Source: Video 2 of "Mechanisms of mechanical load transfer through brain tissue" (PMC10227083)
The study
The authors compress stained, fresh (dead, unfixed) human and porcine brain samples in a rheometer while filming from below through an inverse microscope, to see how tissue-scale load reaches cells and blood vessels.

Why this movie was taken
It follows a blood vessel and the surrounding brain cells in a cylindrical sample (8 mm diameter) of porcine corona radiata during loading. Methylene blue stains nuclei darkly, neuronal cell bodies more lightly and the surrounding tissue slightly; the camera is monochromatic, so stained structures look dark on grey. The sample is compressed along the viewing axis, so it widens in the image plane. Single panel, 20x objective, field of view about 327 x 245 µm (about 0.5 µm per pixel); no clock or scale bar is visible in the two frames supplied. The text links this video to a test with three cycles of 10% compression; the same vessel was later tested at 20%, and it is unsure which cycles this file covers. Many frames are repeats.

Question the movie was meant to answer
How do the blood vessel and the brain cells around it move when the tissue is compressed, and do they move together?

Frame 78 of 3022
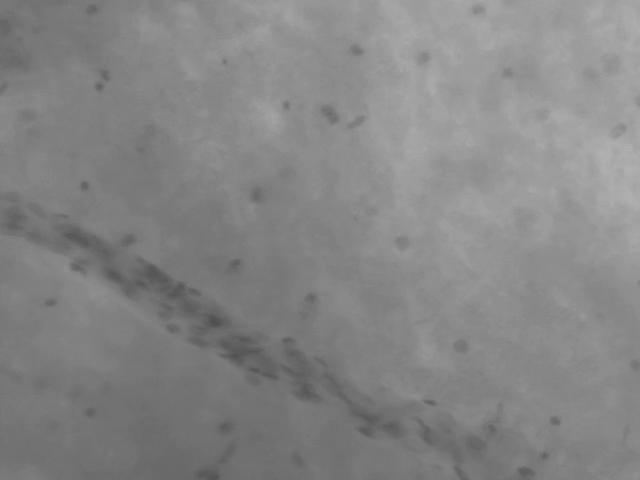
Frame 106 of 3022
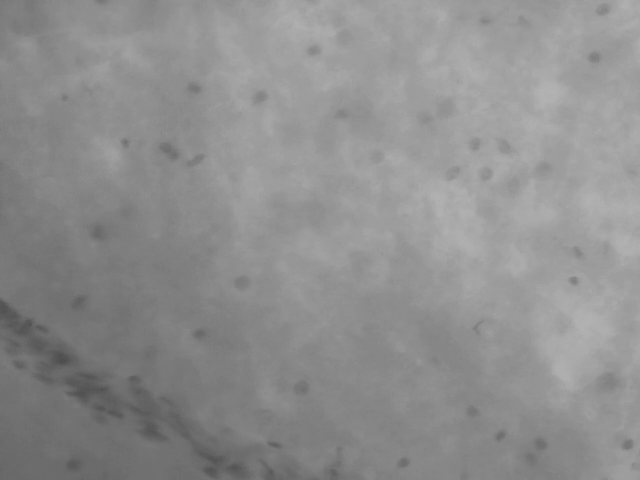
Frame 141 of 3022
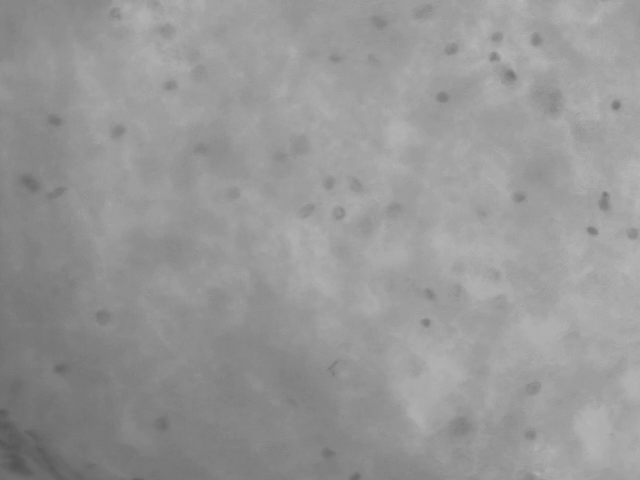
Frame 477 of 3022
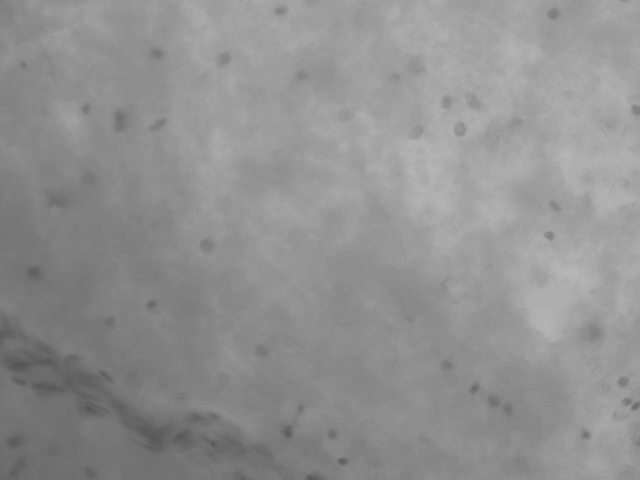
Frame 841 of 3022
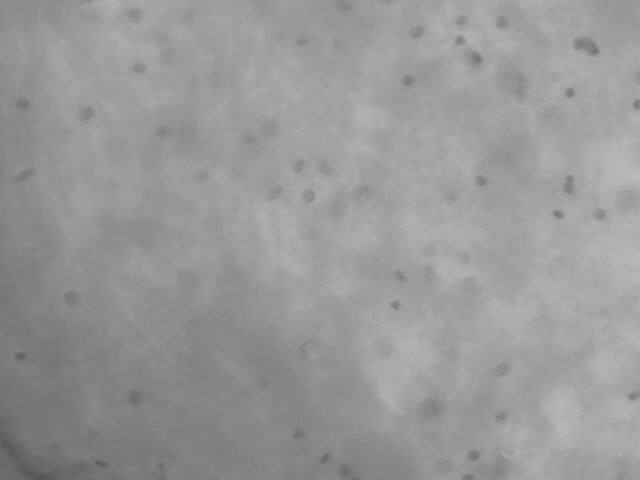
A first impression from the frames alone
A cell cluster shows backlash: it lags its neighbours in both directions by a similar distance. The cluster's separation from the neighbouring nucleus, estimated by eye from the contact sheets, is about 12-14 µm in the first outward stroke (78-141), 20-23 µm on the first return (477-769), about 35 µm on the second return (1196-1452), about 20 µm again on the third outward stroke (1538), and about 35 µm on the third return (1905-1965). The neighbouring nucleus keeps nearly constant offsets from other nuclei, so the cluster itself appears to be moving differently. It also changes from a compact clump to a rod of several bodies. Earlier notes treated lagging bodies as isolated events. The repeated pattern suggests a loosely tethered group with a roughly fixed play, perhaps dragged by the glass at the cut face, or a deeper or shallower layer reporting shear through the thickness. In frame 2050 it still seems displaced although the rest of the field looks much like frame 1, so it may keep a record of past loading.

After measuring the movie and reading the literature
Two cell bodies shift against neighbours during compression
In one squeezed pig-brain sample, a small cell clump and one separate nucleus shifted against their neighbours during load cycles and followed partly different paths on loading and unloading; the cause, perhaps drag near the glass, is untested.

What could not be tested comes first: depth, glass friction and position at peak load are not in this file, so the cause is open.

The first reader saw a dark cell clump change its distance from a nearby elongated nucleus over three compression cycles. That change is real. A kymograph locked on the nucleus shows another small nucleus staying about 73 px away while the clump moves between them. Five controls drift by about 3-11 px; the clump shifts by 20 and then over 40 px from its starting offset, with plateau scatter under 1 px. The by-eye distances were good.

The description as backlash holds only in part. In the first loading the clump does not lag over 559 px of travel. The first unloading and second loading are nearly retraced: at similar tissue position the offsets differ by 4 px, about what controls do. Only the second unloading and third loading differ clearly, by about 24 px (12 µm), so one of two testable pairs shows a loop. Much of the second-unloading shift happened off screen. At the start of reloading the clump still moves at 57-74% of the tissue's rate, so it is not free play. The 'rod' is the two-body clump, turned, against a stationary nucleus. Frame 2050 follows an edited transition.

One other nucleus, about 270 px away, also shifts against its neighbours, from +16 px at the first peak to about -30 px after unloading, in two cycles. Its loading and unloading paths differ by roughly 10-17 px, with few controls. Two features go against simple friction: it shifts mostly late in unloading, and it already shifts in the first loading. It is therefore not a second case of loosening after the first peak.

Across the field, 3 of 51 and 2 of 58 tracked points lagged by over 6 px in the first two unloadings and none led; in the second and third loadings, 8 of 71 and 4 of 78 lagged while 8 and 5 led. There is no general rule of lagging cells.

I favour a layer that moves differently, possibly dragged by the glass, at about 45%. Shear between depths or steep local strain has about 25%, local slip about 20%. Purely elastic behaviour does not explain the clump's second loop.

The paper plots only the first 10% loading of this vessel (Fig 4b). It already reports neurons displaced less than neighbours, vessel sliding and permanent rearrangement. The other movie has one cycle and could not test this. What remains new is a small measured detail of two objects in one sample.

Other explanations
A. Slip of isolated bodies in softened or torn parenchyma at one depth, about 20%. For: cluster is firm in L1, loose later; near in-focus nuclei do not follow. Against: 117 already shifts in L1, before any unloading; no cavity seen; depth unknown.
B. Elastic or viscoelastic shear between depths, or steep local strain near the unloaded end, about 25%. For: U1/L2 nearly retraced; 117 shifts chiefly over the same end of its path in both directions (a check plot). Against: the cluster's U2/L3 difference of about 24 px at similar tissue position, so purely elastic shear does not cover that pair; nucleus y also differed (112 against 120), so the match is near, not exact.
C. Debris or a detached group between sample and glass, about 8%. For: the cluster rotates. Against: it follows the tissue at 0.9-1.0 for most of its path.
D. Wrong matching, about 2%. Continuous inside each visible stretch; identity across off-screen peaks is inferred from two fixed neighbours.

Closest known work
Nearest paper opened: PMC10227083 (the source). Same: this sample; cells moving less than neighbours, different displacement on loading and unloading near the vessel, permanent rearrangement. Left as new: only the measured path of 2 parenchymal objects over the unplotted 10% cycles 2 and 3.
Not opened, search openings only: PMC4126384 (white matter kinematics model), PMC4148183 (nuclei as markers of microscale sliding in fatigued tendon), PMC4448843 (partial slip at an elastic contact). Eight title/abstract searches found no report of this in brain, which is weak evidence of absence.

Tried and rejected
Whole-field count, residuals over 6 px against a smooth fit: U1 3 of 51 lag, 0 lead; U2 2 of 58 lag, 0 lead (cluster only 5.0 px in that window, below threshold); L2 8 of 71 lag, 8 lead; L3 4 of 78 lag, 5 lead. L1 had 6 false residuals of about 100 px or more from lost tracks and was discarded. So in loading about as many objects lead as lag, many on or below the vessel, where the smooth fit is poor; the count does not support a rule that misfits always lag. With the local-neighbour comparison, 117 in L1 was -1 px in x on 4 scattered neighbours, unlike the +16 of a check.
Edge sharpness as depth gauge: not decisive. Rigid stage shift at f1903-1963: rejected as fully rigid (5.8-5.9 px rms), but positions there rest on hand seeds. An early track drifted after f1891 and was redone. Objects 25, 129, 138: smaller or inconsistent shifts, identity uncertain, not counted. 20% cycle viewed, not measured. My first draft called 117's 46 px range a loop width and said lag builds at reversal; both are withdrawn.

